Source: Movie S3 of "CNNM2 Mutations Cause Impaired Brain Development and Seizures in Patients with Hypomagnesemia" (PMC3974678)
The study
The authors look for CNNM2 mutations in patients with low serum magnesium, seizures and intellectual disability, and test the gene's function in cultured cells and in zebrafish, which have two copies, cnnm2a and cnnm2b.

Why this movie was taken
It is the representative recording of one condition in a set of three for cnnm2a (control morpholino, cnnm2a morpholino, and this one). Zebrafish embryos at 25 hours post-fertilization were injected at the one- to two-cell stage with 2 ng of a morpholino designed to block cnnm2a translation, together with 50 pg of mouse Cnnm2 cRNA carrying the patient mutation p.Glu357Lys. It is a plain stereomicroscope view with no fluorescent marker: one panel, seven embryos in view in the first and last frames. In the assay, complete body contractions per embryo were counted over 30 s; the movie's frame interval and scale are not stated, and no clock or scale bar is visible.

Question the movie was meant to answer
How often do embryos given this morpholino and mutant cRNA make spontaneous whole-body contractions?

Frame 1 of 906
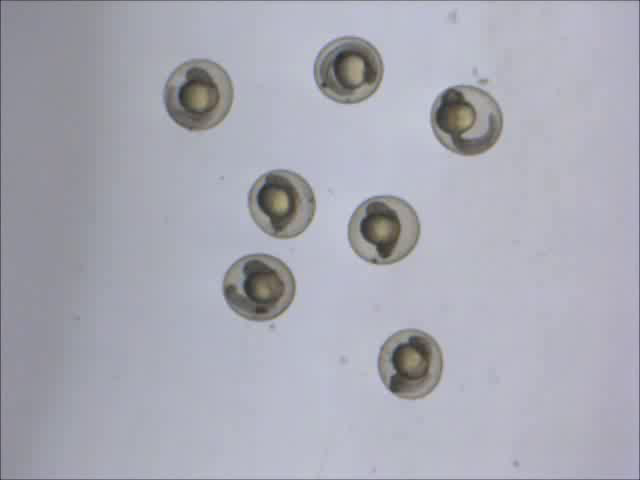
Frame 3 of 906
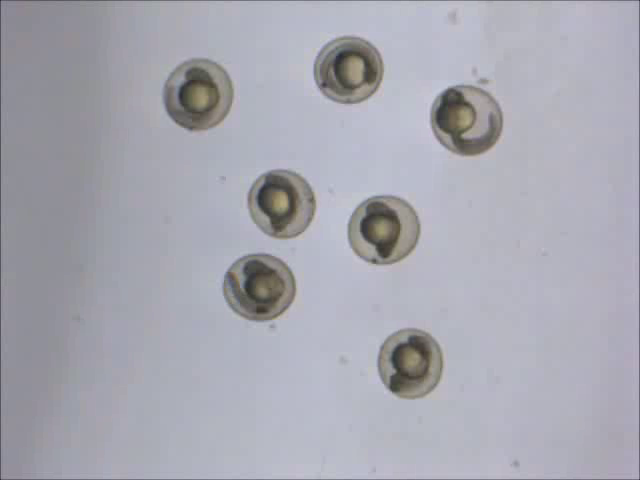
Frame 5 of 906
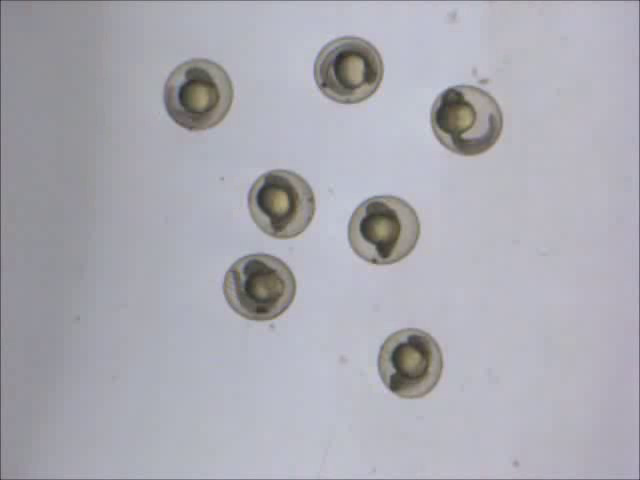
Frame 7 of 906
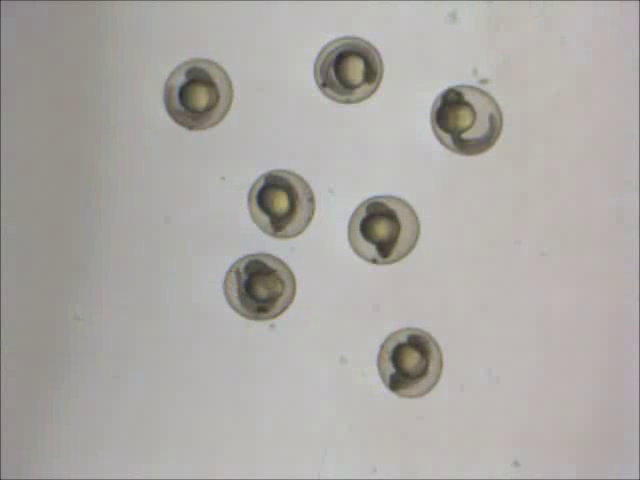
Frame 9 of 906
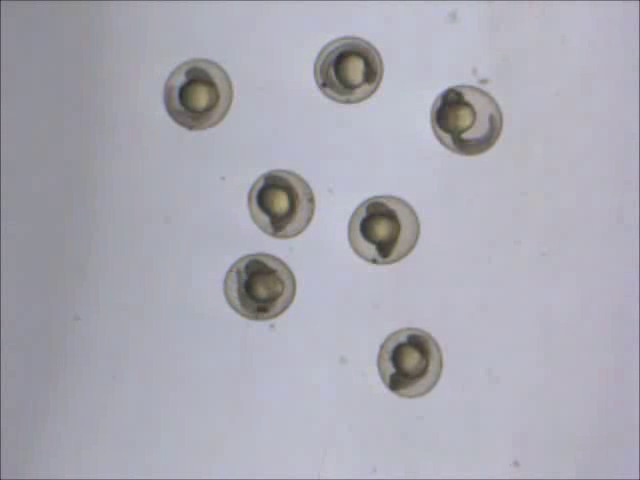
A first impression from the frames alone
Embryos given p.Glu357Lys cRNA move more than the morpholino-alone embryos, rather than only failing to be rescued. The bout counts in the summary average about 9 per embryo here, about 4 with cnnm2a morpholino alone and about 1 with control morpholino. An inert mutant protein should leave the rate at the morphant level. An excess would suggest that the mutant protein interferes with remaining Cnnm2a or with Cnnm2b, which fits the dominant disease seen with this variant. The mechanism is inference. One clip per condition, small stage or temperature differences, or an unspecific effect of the cRNA could give the same ranking.

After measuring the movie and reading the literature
Embryos twitch most often with patient-mutant RNA
Fish embryos depleted of a magnesium-handling gene contracted more often on average when also given RNA carrying a patient's mutation, as the source paper already states and plots; whether the mutant protein interferes with remaining normal protein is untested.

First, what could not be tested. No clip, and no passage or figure I read, shows mutant cRNA without morpholino, mixed wild-type and mutant cRNA, or mutant cRNA in genetic nulls. The proposed mechanism, interference with remaining Cnnm2, therefore stays an inference.

At about one day old, zebrafish embryos coil spontaneously, driven by spinal circuits. I tracked every embryo in all six clips and counted bouts the same way. Mean bouts were 1.1 in control (14 embryos), 5.0 with cnnm2a morpholino (6) and 9.3 with added p.Glu357Lys cRNA (7). Four of seven mutant-cRNA embryos exceeded every morphant, one tied the highest, two fell inside the morphant range. In the cnnm2b set the means were 0.7 (12), 3.3 (12) and 11.1 (10), with seven of ten above every morphant. The ranking held at nine settings, background gave no false bouts, and montages show whole-embryo rotations at most bouts.

Several measurements weaken the cnnm2a comparison. It never reached p < 0.05 (permutation p 0.055; up to 0.42 at the strictest threshold), and time spent moving is equal (0.13 in both). In the cnnm2b set, time moving does rise (0.20 against 0.04). The morphant clip is more magnified, and I ran neither a scale-matched recount nor blind counting.

The authors' larger sample settles the observation, and they report it. The Results say mutant cRNA "even worsened" the phenotype, citing this movie, and give a 4-fold rise for cnnm2b. Figures 6F and 7F plot both, n = 30, with separate significance letters. The Discussion repeats it.

The same figures show wild-type cRNA at that dose restoring control rates, which argues against a simple RNA-load effect. Other endpoints are mixed: more dead or severe larvae and lower magnesium in the cnnm2b set, but no worse magnesium in the cnnm2a set and no worse touch response in either.

A harmful effect of the mutant product is my best reading, about 60%, split evenly between interference and toxicity independent of wild-type protein. Interference is plausible because the mutant reaches the surface without transporting and CNNM2 domains dimerise. Against it, deletion and stop-gain alleles also cause dominant disease and haploinsufficiency has been proposed (PMC8481361). Batch or toxicity differences remain possible.

Verdict: real on average, repeated in the one other mutant-cRNA clip, and already published in the source paper. Only an untested mechanistic label is left as new.

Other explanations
1. Toxic effect of the mutant protein independent of wild-type Cnnm2: 30%. Fits every count equally well; no test here separates it from interference.
2. Batch, clutch, RNA-preparation or general toxicity difference: about 25%. For: higher death with mutant cRNA; with wild-type cRNA death also looks somewhat higher than with cnnm2b-MO alone in Fig 5E; no clutch matching or blinding found in Methods passages read. Against: repeats with two morpholinos, wild-type cRNA at the same dose rescues.
3. Stage or temperature difference between dishes: about 10%. Coiling rate depends on both (established knowledge). Against: n=30 over several dishes, two sets.
4. Counting or imaging artefact producing the ranking: under 5%. Zero background false bouts, visible rotations, nine settings; but the size of the S3-S2 gap depends on threshold, and the magnification check was not run.

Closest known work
PMC3974678 (source; opened): nearest, the same observation stated, plotted and tested with n=30. Left as new: only the naming of interference with residual Cnnm2, which is untested.
PMC8481361 (opened, keyword reading): lists p.Glu357Lys patients and suggests haploinsufficiency for dominant disease, the opposite mechanism.
PMC10959950 (opened, keyword reading): heterozygous CNNM2 variants and dimer modelling; no hit for 'dominant-negative', p.Glu357Lys or zebrafish.
PMC9277586, PMC8050252, PMC7492806, PMC11855589, PMC7527205 (opened, keyword reading): cite or tabulate the source's results; no hit on a mutant-cRNA excess or dominant-negative CNNM2.
PMC6438259 (opened, keyword reading): mutant Ahi1 in zebrafish gives a defect its null lacks (toxic gain of function); same logic, different gene and assay, with the genetic null missing here.

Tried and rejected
First full-resolution tracking script returned nothing; replaced at half resolution. Noise, flicker and drift as the source of bouts: rejected by background patches. More time spent moving: rejected for S3 v S2 (0.132 v 0.134), holds for S6 v S5 (0.196 v 0.037). All S3 embryos being hyperactive: rejected, 2 of 7 lie within the morphant range and 1 ties the maximum. Significance of S3 v S2 on these clips alone: not reached. Generic RNA effect: argued against by wild-type cRNA. Published dominant-negative CNNM2: not found. Not run: magnification-matched recount and blind manual counts.

